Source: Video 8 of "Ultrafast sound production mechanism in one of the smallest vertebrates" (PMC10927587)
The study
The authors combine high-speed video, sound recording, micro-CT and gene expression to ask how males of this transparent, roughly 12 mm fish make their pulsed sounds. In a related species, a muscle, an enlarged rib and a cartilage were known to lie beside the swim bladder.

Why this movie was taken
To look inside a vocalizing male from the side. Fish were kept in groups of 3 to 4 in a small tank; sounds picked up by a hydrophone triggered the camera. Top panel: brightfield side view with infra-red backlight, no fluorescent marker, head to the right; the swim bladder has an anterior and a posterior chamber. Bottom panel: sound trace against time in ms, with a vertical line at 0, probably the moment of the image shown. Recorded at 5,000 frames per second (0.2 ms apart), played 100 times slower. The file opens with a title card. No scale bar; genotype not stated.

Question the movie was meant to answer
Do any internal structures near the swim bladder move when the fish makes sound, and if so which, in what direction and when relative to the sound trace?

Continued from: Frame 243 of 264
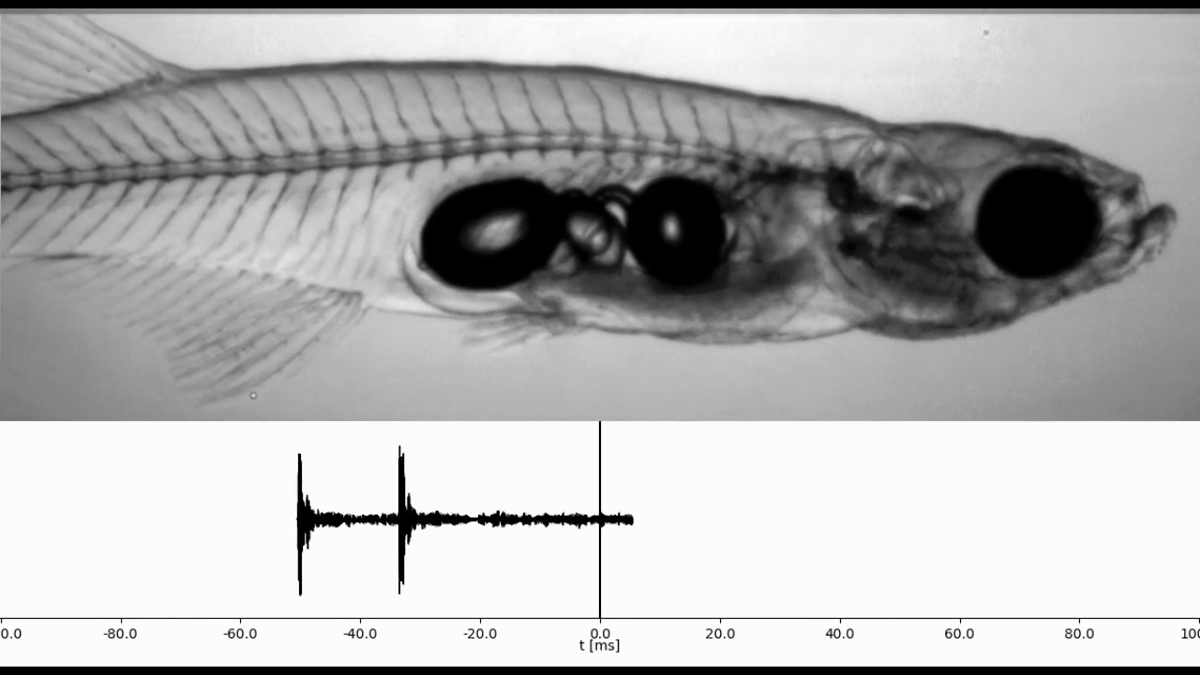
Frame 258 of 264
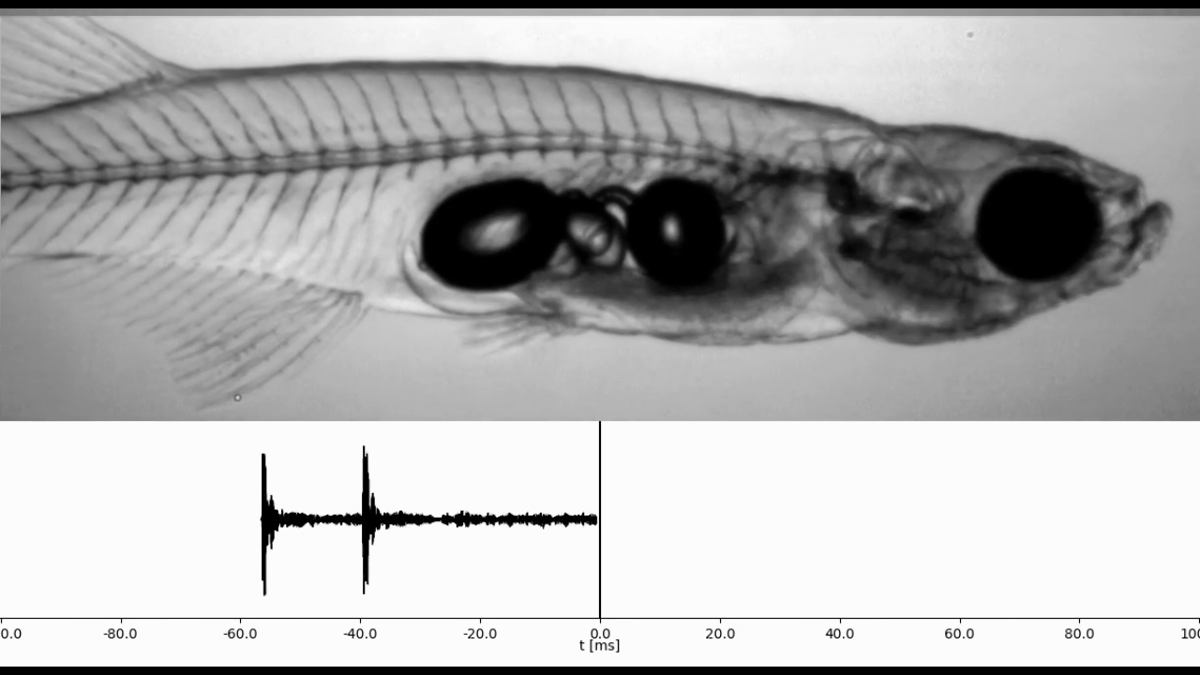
The sonic apparatus remains at rest to the end of the recorded sound, about 39 ms after the second pulse began. Both swim-bladder chambers keep their outlines, and the streaks in front of the anterior one stay put. The last fraction of a millisecond of image has no sound trace beneath it, so it cannot be paired with silence.

What does move is the head: the throat floor sinks a little further and the lower jaw tip draws back slightly while the eye barely shifts. This continues the marginal change seen before and makes a slow breathing movement, with the mouth cavity expanding to draw in water, more likely. It comes without sound or a stroke beside the bladder, as he glides at just over 2 cm/s.

Overall, the movie supports an abrupt tailward push on the anterior chamber at the second pulse, held for about 5 ms and then released quickly and silently; the first pulse shows the same hold and release. It alone does not settle whether the part is rib or cartilage, or whether it moves a fraction of a millisecond before the sound.

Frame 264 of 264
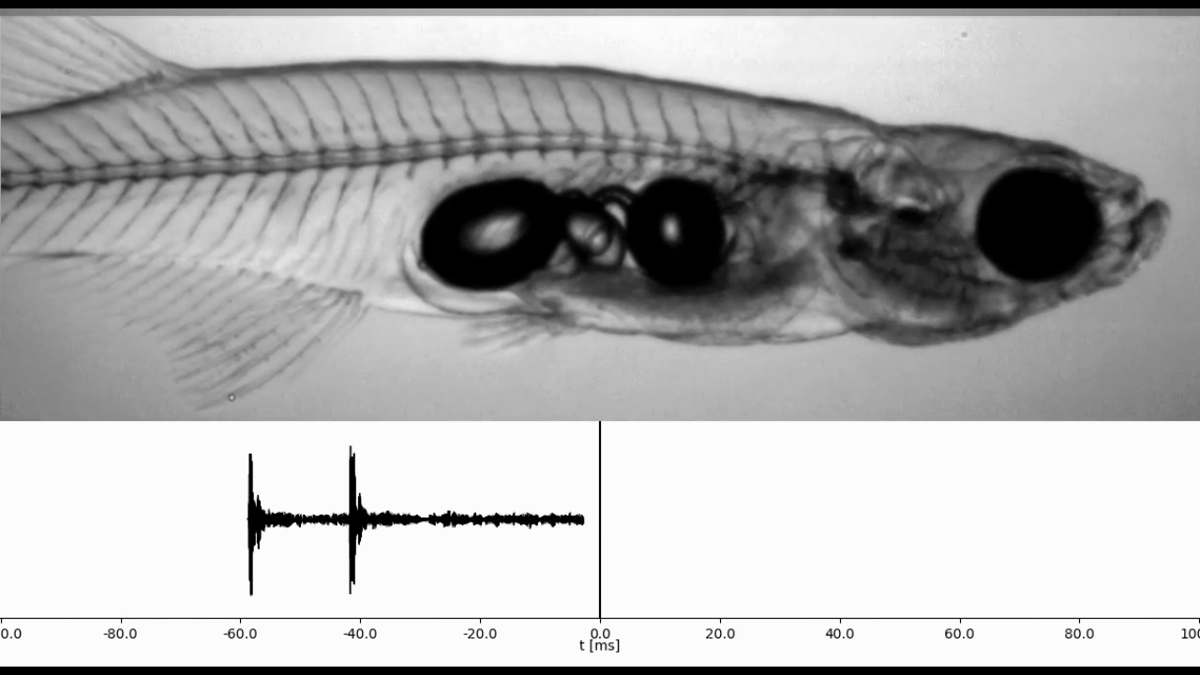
The sonic apparatus shows no further activity: about 41.5 ms after the second pulse began, neither gas chamber changes outline and the streaks in front of the anterior one hold their place over this last 2 ms or so. The sound trace has already ended, so silence cannot be confirmed for these final images. The missing stroke still argues against another pulse, provided that every pulse comes with the displacement seen here. That rests on two examples: one complete stroke, and one caught only while held and released.

The male keeps gliding forward at roughly 2 cm/s with no tail beat, and the throat and jaw show no clear further movement, so the possible breathing movement is neither strengthened nor ruled out. The resting state therefore needs no visible skeletal adjustment, as expected if elastic attachments hold the part away from the bladder until the sonic muscle is driven again.

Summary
The gas-filled swim bladder radiates the sound, probably because a stiff part in front of its anterior chamber is thrown against it by the sonic muscle; neither the muscle nor its nerves can be seen acting. The male makes two brief pulses about 17 ms apart. With the second, dark tissue at the upper front of the anterior chamber jumps tailward within half a millisecond or so of the sound's onset, and the chamber shortens by about 3% from front to back. Loud sound fades within about 2.5 ms, but the push is held for about 5 ms and is then released within one step, about 6 ms after onset, without a click. The first pulse, hidden at its start by the title fade-in, shows the same held state and an abrupt silent release between 4.0 and 4.8 ms after onset. Between and after the pulses nothing moves beside the bladder, up to the movie's end about 41.5 ms after the second onset; the trace stops some 2.5 ms earlier. The male glides forward throughout.

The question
The movie largely answers it. Yes, a structure immediately in front of the anterior chamber moves with the sound, and it moves tailward, towards the chamber, by a few hundredths of a millimetre if the fish is 12 mm long. The stroke appears between frames 164 and 165, holds through frame 177 and is gone by frame 178; the first pulse's release falls between frames 133 and 134. The chamber's lower front margin retreats and its rear margin comes slightly forward, as expected if it is compressed, though overlying tissue could add to this. Rest frames 178–264 show no repeat. No gradual approach precedes the sound, and the order within about half a millisecond of onset is unresolved, because the file keeps roughly every second camera image and its sound trace advances unevenly. The moving part is probably the drumming cartilage, which in males of this species is cupped by the drumming muscle in front of this chamber (PMC8460714); another recording of this study reports the fifth rib moving towards the head, the opposite way. This movie alone does not resolve its outline.

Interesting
1. The push outlasts the sound: it is held for about 5 ms, then let go quickly, and only the strike is loud. This could mean that stored tension makes the strike far more abrupt than muscle relaxation makes the release. Confidence is high for the hold, moderate for the quick release since video compression can sharpen a step, and low for the cause. Faster imaging with sonic muscle recordings would test it.

2. The two bursts have similar height and shape, including a smaller swell about 1.5 ms after onset, and both end in the same kind of release. The similarity suggests a stereotyped stroke by one muscle. In another recording of this study, calls at about 60 pulses per second displace the same side of the bladder each time, for about 4.5 ms from the sound's onset, which fits. The swell could be bladder rebound or tank resonance. Confidence is high for the resemblance, low for the swell's origin. Recording in different tanks, and playing a click through each, would separate them.

3. The male calls while gliding without an evident tail beat, and his throat deepens steadily from the quiet interval onward, while by the end his lower jaw has drawn back. Breathing or swimming may be coordinated with calling. Confidence is moderate for the throat and jaw movement, since the head also tilts, and low for coordination. Many bouts, aligned to pulse time and compared with silent swimming, would test it.

